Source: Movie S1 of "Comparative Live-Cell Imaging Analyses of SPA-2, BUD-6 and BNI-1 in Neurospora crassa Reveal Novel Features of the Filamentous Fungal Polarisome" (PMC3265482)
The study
The authors film three putative polarisome proteins (SPA-2, BUD-6, BNI-1) at many developmental stages of the filamentous fungus Neurospora crassa, to map where and when each one localizes, and compare this with deletion mutants.

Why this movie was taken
It belongs to the description of BUD-6 during septum (cross-wall) formation in otherwise normal mature hyphae. BUD-6 is tagged with GFP and expressed from the ccg-1 promoter. The dye FM4-64 stains the plasma membrane and organelle membranes. Live laser scanning confocal microscopy. Three stacked panels show the same field: top, BUD-6-GFP (grey); middle, FM4-64 (grey); bottom, merge (BUD-6-GFP green, FM4-64 red). A printed clock runs from 0 to 486 s; frames are roughly 9 s apart (calculated from the clock and frame count). A scale bar is drawn in the merge panel, but its length is not stated for the movie.

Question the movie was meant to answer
Does the distribution of BUD-6-GFP in the hypha change over time, where, and how does its timing and position relate to any change in the FM4-64-stained membranes?

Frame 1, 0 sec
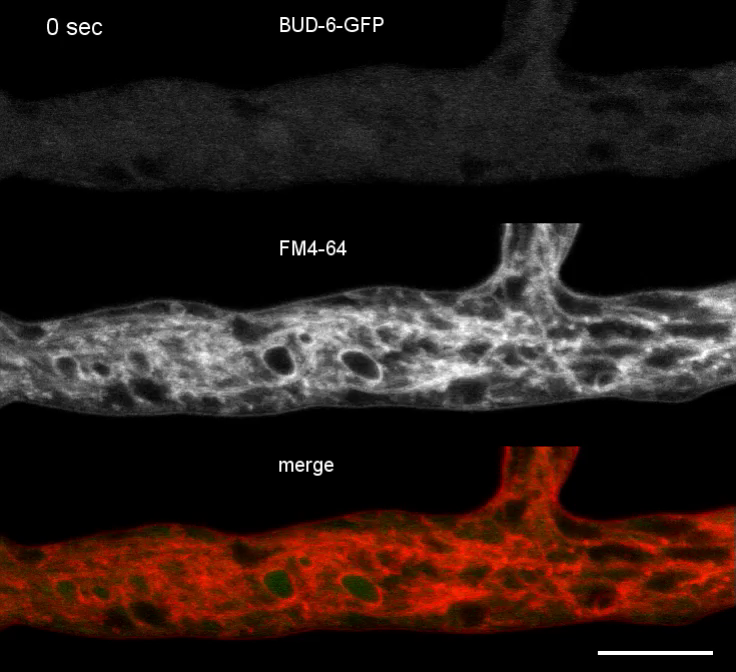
This is a mature Neurospora hypha with a side branch, a multinucleate tube whose cytoplasm can be partitioned by septa. In Neurospora, a septum begins as a tangle of cortical actin and myosin cables, present more than five minutes before the membrane folds inward; it condenses into a ring, which constricts as membrane and wall follow, leaving a central pore through which cytoplasm and organelles pass [PMC4011870]. The formin BNI-1 joins only as the tangle becomes a ring, and both form without it [PMC4011870]. In yeast, BUD-6 helps formins nucleate actin, so here it probably acts with BNI-1 on ring maturation. The experiment asks whether BUD-6 gathers at the cortex before, during or after the membrane ingresses.

At present the hypha shows no sign of septation in this plane, although an unlabelled actin tangle could already exist. BUD-6-GFP is dim and spread through the cytoplasm, with no cortical spot or band, which suggests a largely soluble, unrecruited pool. FM4-64 outlines an uninterrupted lateral plasma membrane and a dense, lengthwise network of internal membranes, with no cross-wall in the trunk or at the branch base. Some organelles exclude BUD-6-GFP and are probably vacuoles. Two larger, membrane-rimmed ovals contain slightly more signal than their surroundings; they could be nuclei admitting the protein or vacuoles holding GFP breakdown products or autofluorescence.

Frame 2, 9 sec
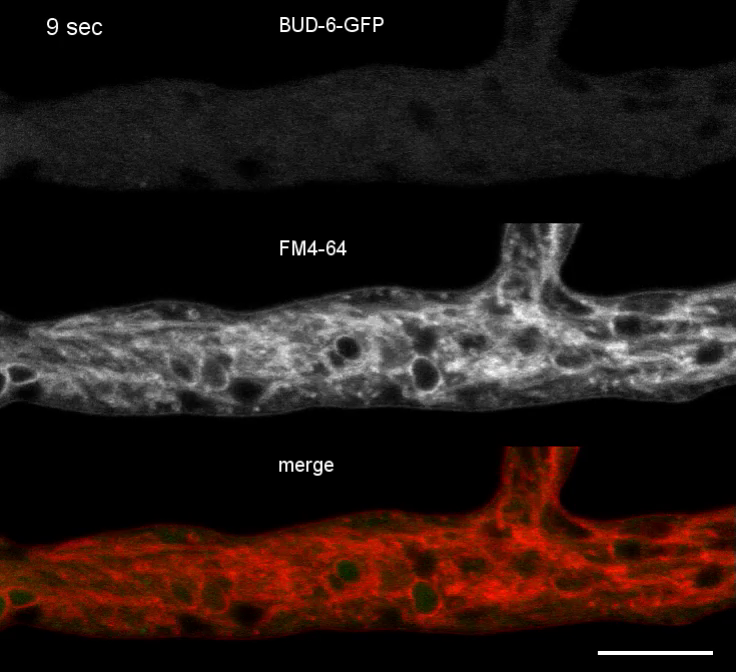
The hypha is carrying its contents along by bulk cytoplasmic flow while its cortex stays quiet. Within 9 s the FM4-64-stained organelles and membrane network have rearranged along the trunk and in the branch base, yet the lateral plasma membrane keeps its outline. Two membrane-rimmed ovals reappear with similar spacing nearer the branch, displaced by over half the hyphal width. If they are the same pair, they were swept along together, as expected for pressure-driven mass flow, although motor transport could contribute and 9 s sampling leaves their identity uncertain.

BUD-6-GFP remains dim and diffuse, with no stable cortical band, and the membrane shows no infolding. A small fleck lies at the trunk cortex well upstream, on the side opposite the branch, and would have to stay there to suggest anchoring. A soluble pool would move with this flow, so septum assembly will require anchoring to the stationary cortex.

The ovals still look slightly brighter in BUD-6-GFP than their surroundings, by roughly a fifth, but this is barely more than the normal unevenness of the cytoplasm. Their lack of internal membrane could account for it, so it does not show that they concentrate the protein.

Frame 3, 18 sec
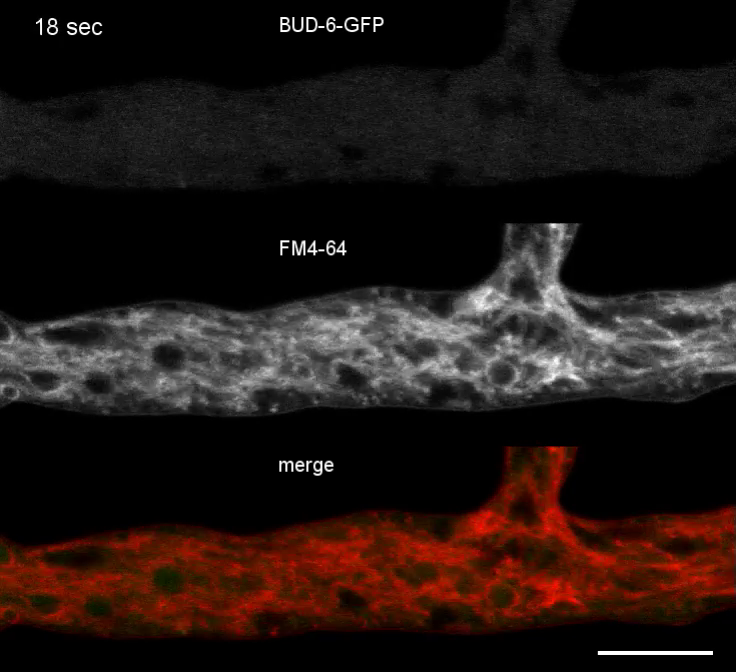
The hypha continues to stream its contents along the trunk toward the branch junction, with septum assembly still not apparent. The two ovals seen earlier have plausible counterparts another half to three-quarters of a hyphal width along, with similar spacing but one rim fainter. Several other FM4-64-poor compartments fit a similar shift. If these matches are right, organelles of different sizes are advancing at about the same speed, which strengthens the case for mass flow over individual motor transport. At the junction, FM4-64-stained membranes now arch between trunk and branch around compartments that exclude BUD-6-GFP, probably vacuoles; some of the stream may be dividing into the branch, but its direction there is unresolved.

BUD-6-GFP stays dim and cytoplasmic. A small fleck lies at the trunk cortex, upstream of the junction and on the side opposite the branch, about a third of a hyphal width beyond the fleck seen 9 s earlier. If it is the same one, it is a particle drifting along the cortex more slowly than the stream, not protein held at a septal site. The lateral plasma membrane remains uninterrupted, with no ingrowth.

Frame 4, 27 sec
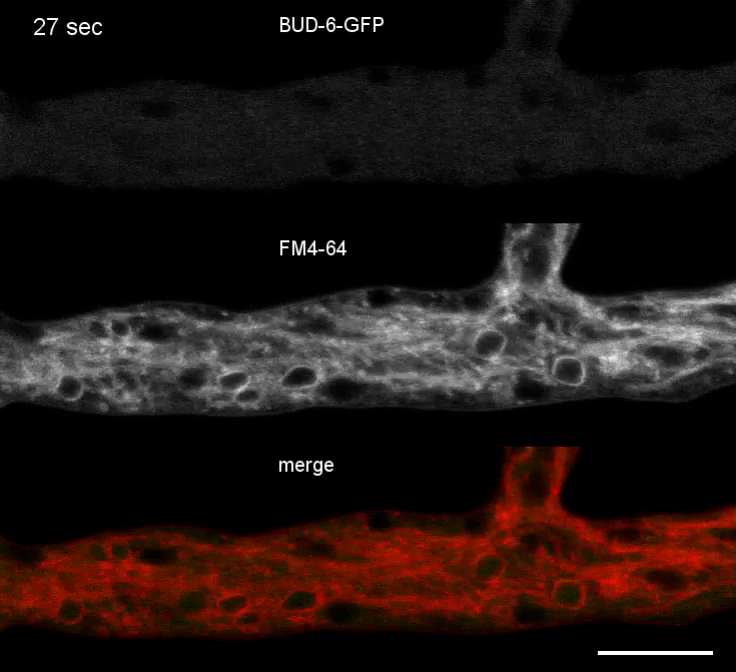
The hypha keeps driving its cytoplasm past the branch junction, and BUD-6 is still not retained at any cortical site. The faint cortical fleck of the earlier intervals is gone, which fits a small particle that drifted off or left the plane, not recruitment. BUD-6-GFP remains dim and diffuse, and the lateral plasma membrane shows no infolding.

The two leading FM4-64-rimmed ovals have shifted together by about 0.6 of a hyphal width. Several compartments that exclude BUD-6-GFP, including some near the cortex, have plausible matches shifted by a similar or slightly larger distance. This again favours bulk flow, and hints that the stream slows little toward the cortex. A GFP-poor compartment in the branch base also appears farther up the branch, so some cytoplasm is probably entering it.

Compartments now fall into two kinds: some exclude BUD-6-GFP, probably vacuoles, while the rimmed ovals are at least as bright in GFP as the cytoplasm. Their FM4-64 rims fit vacuolar membrane, but their identity stays open.

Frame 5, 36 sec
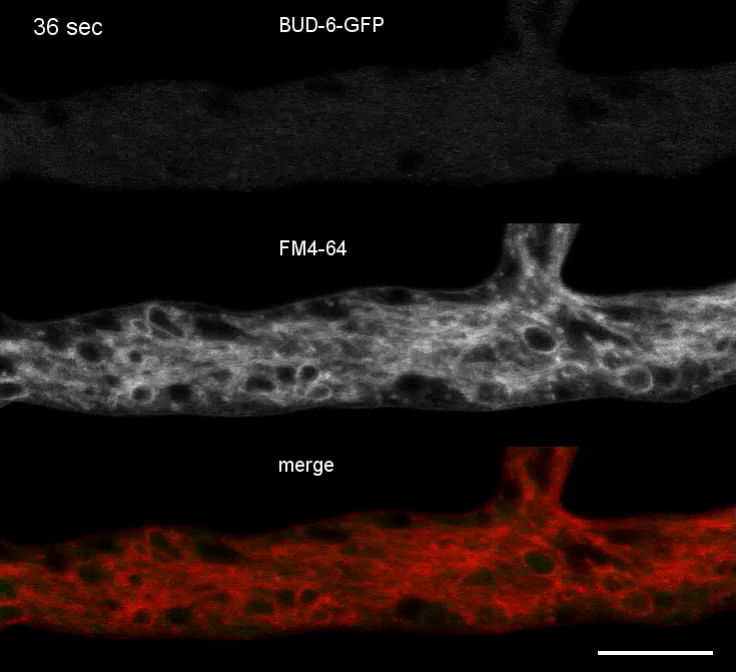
The hypha is still streaming, and BUD-6 remains an unanchored cytoplasmic pool: BUD-6-GFP shows no cortical spot or band, and the FM4-64-stained lateral membrane has no infolding.

Upstream of the branch, several compartments have plausible matches about two-thirds of a hyphal width farther along. They include a GFP-excluding one, probably a vacuole, beside the cortex opposite the branch and smaller rimmed ones deeper in the trunk. Such similar displacement across the tube supports plug-like mass flow.

At the junction the flow looks less uniform. If the two ovals are correctly matched, the leading one kept pace while the trailing one, passing the branch mouth, moved only about half a width, so their formerly steady spacing has widened. Diversion of cytoplasm into the branch could slow the trunk stream there, but drag on internal membranes or a mistaken match would also fit. FM4-64-stained membranes now slant from the downstream corner of the branch base around GFP-poor compartments, probably reshaped by local shear.

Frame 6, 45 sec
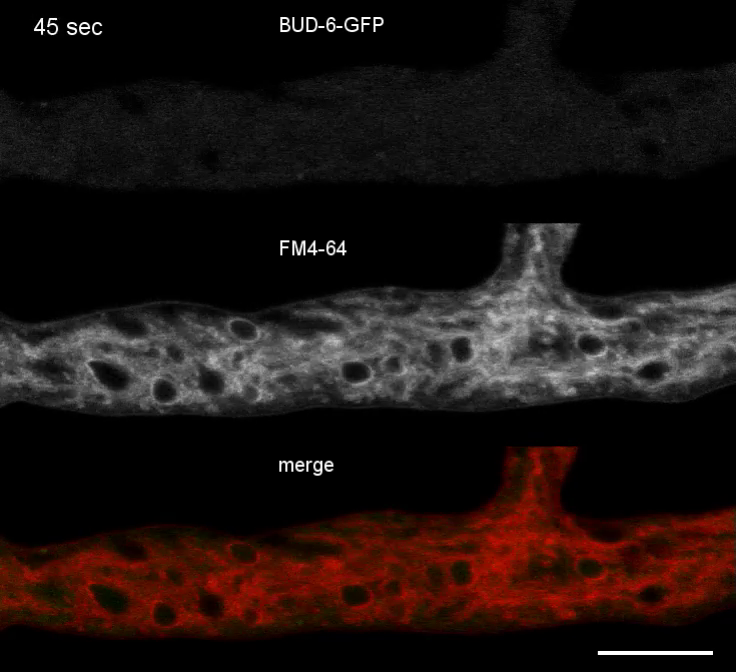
The hypha keeps streaming cytoplasm toward and past the branch, and BUD-6 stays dispersed within it. BUD-6-GFP forms no cortical band. A few faint cytoplasmic and cortical flecks are near noise and would have to persist at one place to suggest recruitment. The FM4-64-stained lateral membrane remains smooth, without infolding.

Upstream of the branch, a rimmed oval near the branch-side cortex and smaller compartments deeper in the trunk have plausible matches about two-thirds of a hyphal width farther along, again supporting mass flow. The oval passing the branch mouth moved only about half a width, so slowing there now has a second interval of support, consistent with some cytoplasm being diverted into the branch. Membranes now converge into a strand along the branch axis, but this does not show flow direction.

A large GFP-excluding compartment, probably a vacuole, has no clear counterpart downstream; it may have left the focal plane or deformed. The leading oval cannot be followed confidently either.

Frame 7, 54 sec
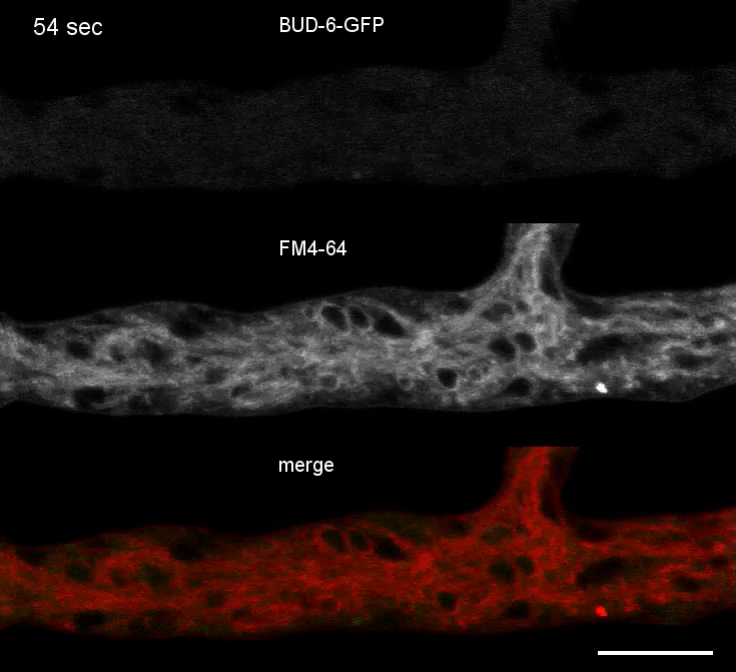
The hypha goes on streaming, with its cytoplasm slowing as it nears the branch. Four FM4-64-rimmed compartments in the trunk have plausible matches in the same order: the rearmost moved about 0.85 of a hyphal width, the foremost, now at the branch mouth, only about 0.6, so the group has bunched up. This graded slowing strengthens the case for flow dividing at the junction. An elongated, GFP-poor compartment now lies in the branch base, probably a vacuole entering or deforming there, while another at the downstream corner has hardly moved, suggesting sheltered cytoplasm or an anchored organelle.

An intensely FM4-64-positive body has appeared near the cortex opposite the branch, just downstream. It has no BUD-6-GFP counterpart and no infolding beside it, so it is probably a membrane-rich aggregate or dye clump carried into the plane rather than a septal site. BUD-6-GFP remains diffuse; a faint cortical fleck upstream is near noise and does not coincide with this body.

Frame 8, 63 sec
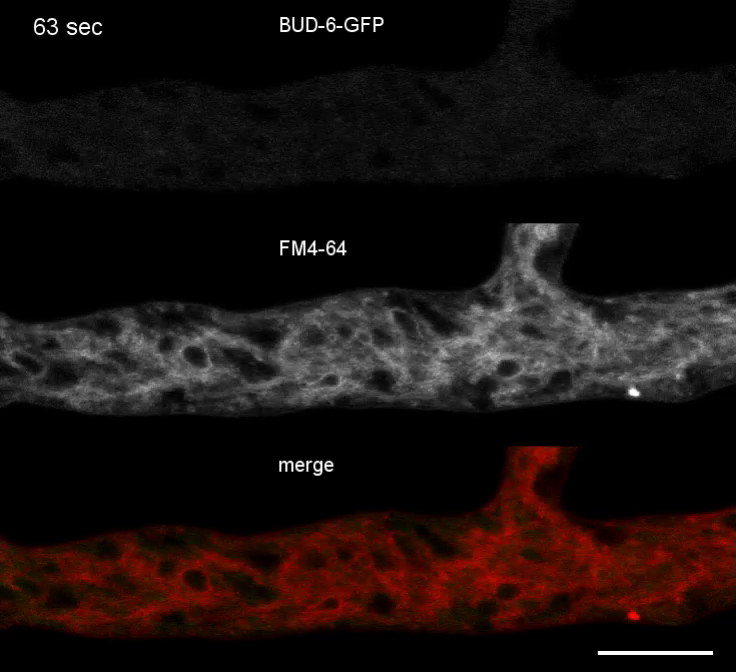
The hypha continues to stream past the branch, and the intensely FM4-64-positive body is now moving with it. It slid about 0.3 of a hyphal width downstream along the cortex, still without a BUD-6-GFP counterpart. That rules against a fixed septal site and supports the earlier reading of a carried membrane aggregate or dye clump.

Its step is short compared with upstream, where plausible matches, including GFP-excluding compartments near both cortices, moved about 0.7 to 0.8 of a width. Compartments approaching or opposite the branch mouth moved roughly 0.4 to 0.6. This fits a stream losing volume to the branch, though drag near the wall could also slow the body. Within the branch base, a GFP-poor compartment, probably a vacuole, now bulges against the downstream wall. The large one just beyond the junction has no clear match.

BUD-6 remains almost entirely dispersed. A very faint BUD-6-GFP fleck has appeared at the cortex opposite the branch, about a third of a hyphal width ahead of the body, but one near-noise frame cannot show recruitment; it would need to hold that place. The upstream cortical fleck has not persisted, and the lateral membrane shows no infolding.

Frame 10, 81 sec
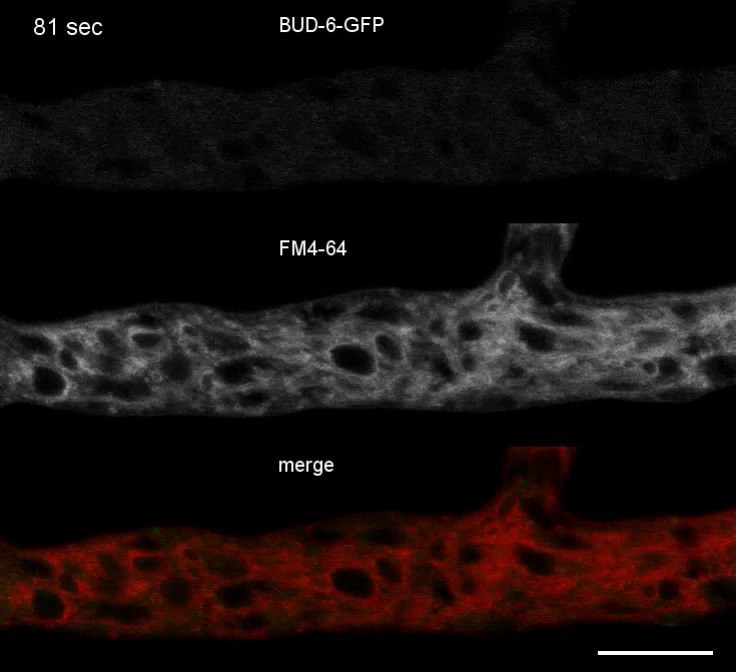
The hypha is still streaming, and a vacuole-rich stretch of cytoplasm now fills the trunk upstream of the branch. Many of its large, FM4-64-rimmed compartments exclude BUD-6-GFP, so they are probably vacuoles. Few match earlier organelles confidently, so new cytoplasm has probably arrived, though a focal shift could also reveal them. Elongated compartments at the branch mouth point from the trunk into the branch, consistent with some flow turning in.

The intensely FM4-64-positive body moved another 0.3 of a hyphal width by 72 s, then vanished, probably out of the focal plane.

BUD-6-GFP is still mostly diffuse, but faint flecks now face each other across the trunk downstream of the branch. The one opposite the branch has kept its place since 63 s, before the bright body reached it and after the body left, and the body itself added only a trace to the BUD-6-GFP signal, so dye bleed-through does not explain it. Its partner on the branch side is just above noise at 72 s and clearer at 81 s. A BUD-6 ring seen in section would give such a pair, so this is probably early recruitment if it persists. Another faint fleck lies upstream on the branch side. The membrane shows no infolding at any of them.

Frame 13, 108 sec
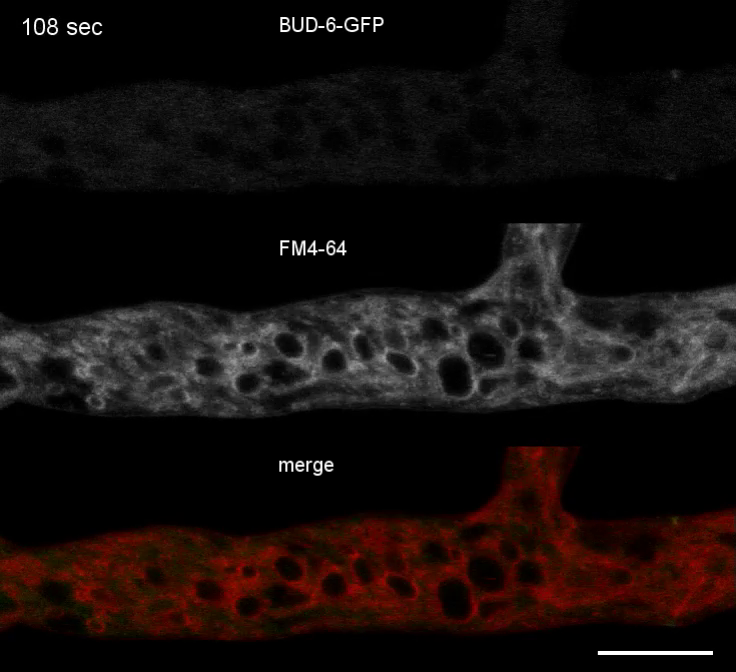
The hypha has begun to mark a septal site: BUD-6 is now retained at two opposite cortical points about one hyphal width downstream of the branch. These are the faint facing flecks of the last interval. They held position at 90, 99 and 108 s while organelles streamed past, and the branch-side one became clearly brighter than other cortex, so anchored recruitment is now the better reading. Two facing spots are what an optical section through a cortical ring would give, though a complete ring cannot be seen in this plane. BUD-6 is probably binding there to promote formin-driven actin assembly. FM4-64 shows no infolding at either point at 90 and 99 s, and at 108 s only a branch-side trace at the limit of noise, so recruitment precedes visible ingrowth. The fleck farther upstream has not persisted.

Flow continues. A probable vacuole at the branch mouth at 90 s has a plausible match inside the branch base at 99 s, supporting diversion into the branch, while more GFP-excluding vacuoles now crowd the trunk up to the junction.

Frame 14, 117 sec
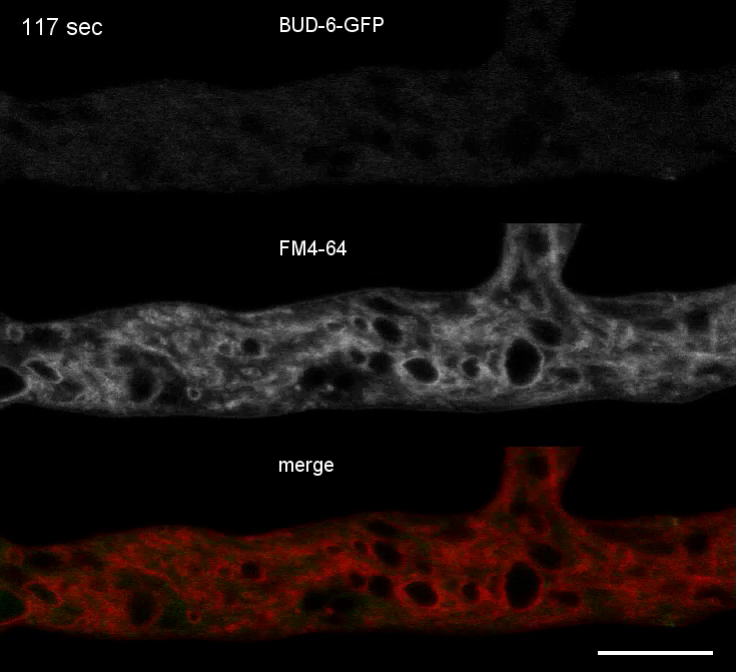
The hypha is holding BUD-6 at the two facing cortical points while cytoplasm still passes between them, and its membrane is just starting to respond. Both BUD-6-GFP spots keep their positions along the hypha, just downstream of the branch. They are now about equally strong, as expected for a ring cut in section. A GFP-excluding compartment, probably a vacuole, has a plausible match about half a hyphal width farther along, having crossed the plane joining the spots. The future septal site is therefore still open, and BUD-6 must be tied to something that does not flow, probably cortical actin or septation proteins on the plasma membrane. A faint FM4-64-stained tick is now detectable at the branch-side spot, probably the first infolding or vesicles gathering there; the opposite spot has none. On that side BUD-6 was present some 30 to 40 s earlier.

The two largest vacuoles advanced about 0.6 of a width to the junction, while several behind them plausibly moved 0.7 to 0.9. A compartment inside the branch moved about a third of a width outward, further supporting flow into it.

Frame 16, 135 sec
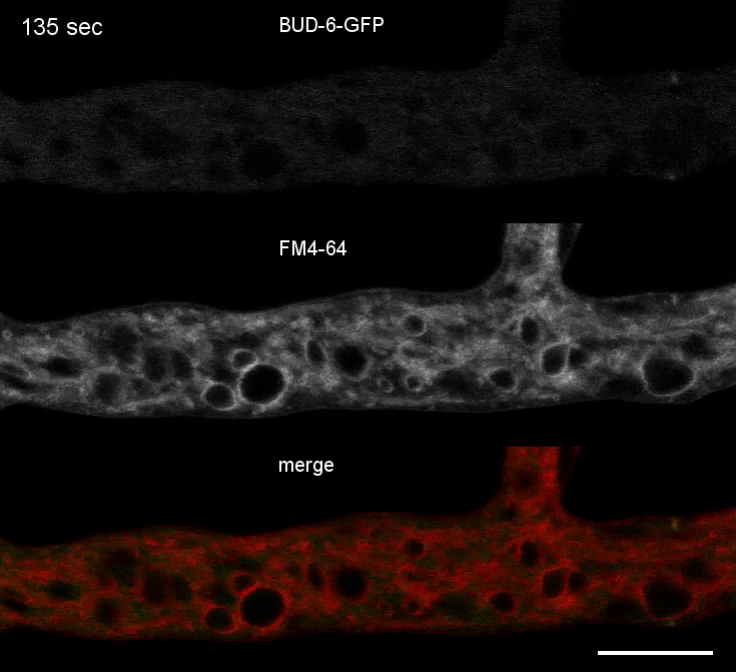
The hypha is building membrane at the marked septal site, starting on the branch side, while the tube there stays wide open. A short FM4-64-positive tick has become distinct beside the branch-side BUD-6-GFP spot at 126 and 135 s. Its fixed position and its orientation across the hypha fit the first infolding of plasma membrane, or vesicles gathering to supply it. It is at least as strong as the GFP signal there, so bleed-through does not explain it. The branch-side spot has also lengthened, its peak shifting inward by about 6% of the hyphal width since 99 s, whereas the opposite spot stays at the wall and has no clear tick. Septum assembly is therefore uneven around the circumference, or the ring is slightly tilted to this plane.

In Neurospora the actomyosin ring constricts as the membrane first folds [PMC4011870], so constriction has probably just begun. A large GFP-excluding compartment, probably a vacuole carried past the junction, now lies between the spots, and the pattern of vacuoles upstream has again been replaced, so streaming continues through the site.

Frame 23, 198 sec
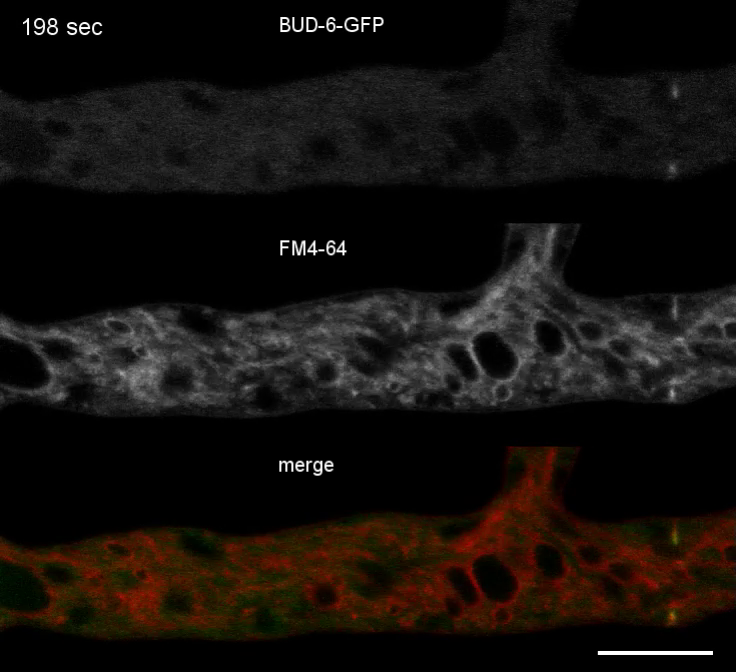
The hypha is now constricting at the marked site and drawing its membrane inward from both walls. The branch side led: its BUD-6-GFP spot moved inward steadily through this interval, whereas the opposite spot stayed near the wall until about 162 s, although an FM4-64-stained tick had appeared there at 144 s. FM4-64-stained lines now reach in from both walls, each spanning roughly a sixth to a quarter of the hyphal width. This supports the earlier reading that the branch-side tick was first ingrowth.

On the branch side, BUD-6 is concentrated along the inner part of the line and faint near the wall, so it has travelled with the advancing edge. That is expected if it belongs to, or rides on, a tightening actomyosin ring, perhaps sustaining formin-driven actin assembly while new membrane and wall are added behind. Neurospora's formin BNI-1 follows the advancing edge in the same way [PMC4011870]. Actin and wall are unlabelled here.

The gap between the arms remains about 0.6 of the hyphal width. A large vacuole lay in it at 180 s, and organelle patterns keep changing, so streaming through the closing septum probably continues.

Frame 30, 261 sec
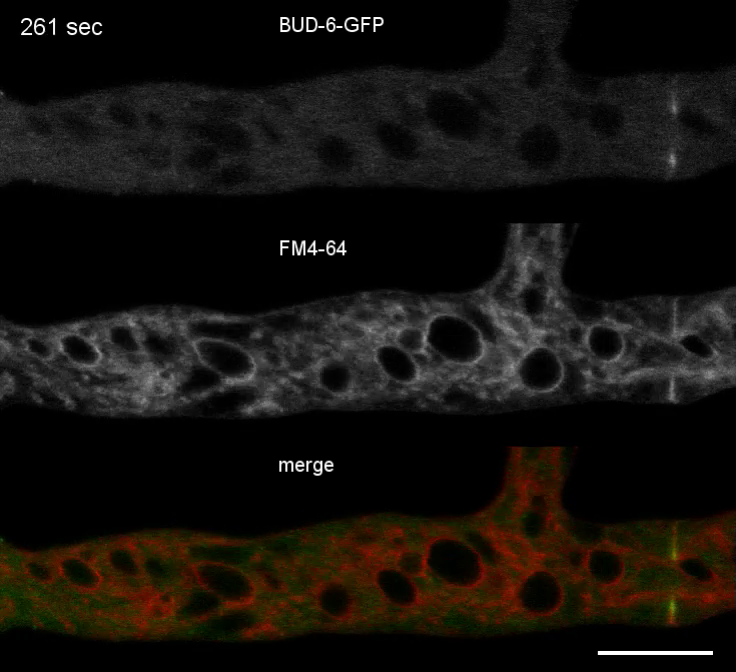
The hypha is closing the septal ring while its contents still pass through. The BUD-6-GFP spots have lengthened and moved inward, narrowing the gap between them from about 0.6 to one-third of the hyphal width. BUD-6 stays brightest at each inner edge, trailing off toward the wall, while the FM4-64-stained line runs back to the wall. This supports BUD-6 travelling with the constricting edge, probably on the actomyosin ring, rather than remaining along the finished membrane.

The opening now shapes the stream. At 234 s a narrow compartment lay lengthwise in it, and a large GFP-excluding vacuole approached at 243 s, drawn out toward the gap. Its plausible match was just beyond the septum at 252 s, having moved slightly over one hyphal width, faster than its previous step, as fluid speeding through a constriction would. Internal membranes now converge on the opening.

A faint BUD-6-GFP fleck at the far upstream cortex needs to persist before it suggests a second site.

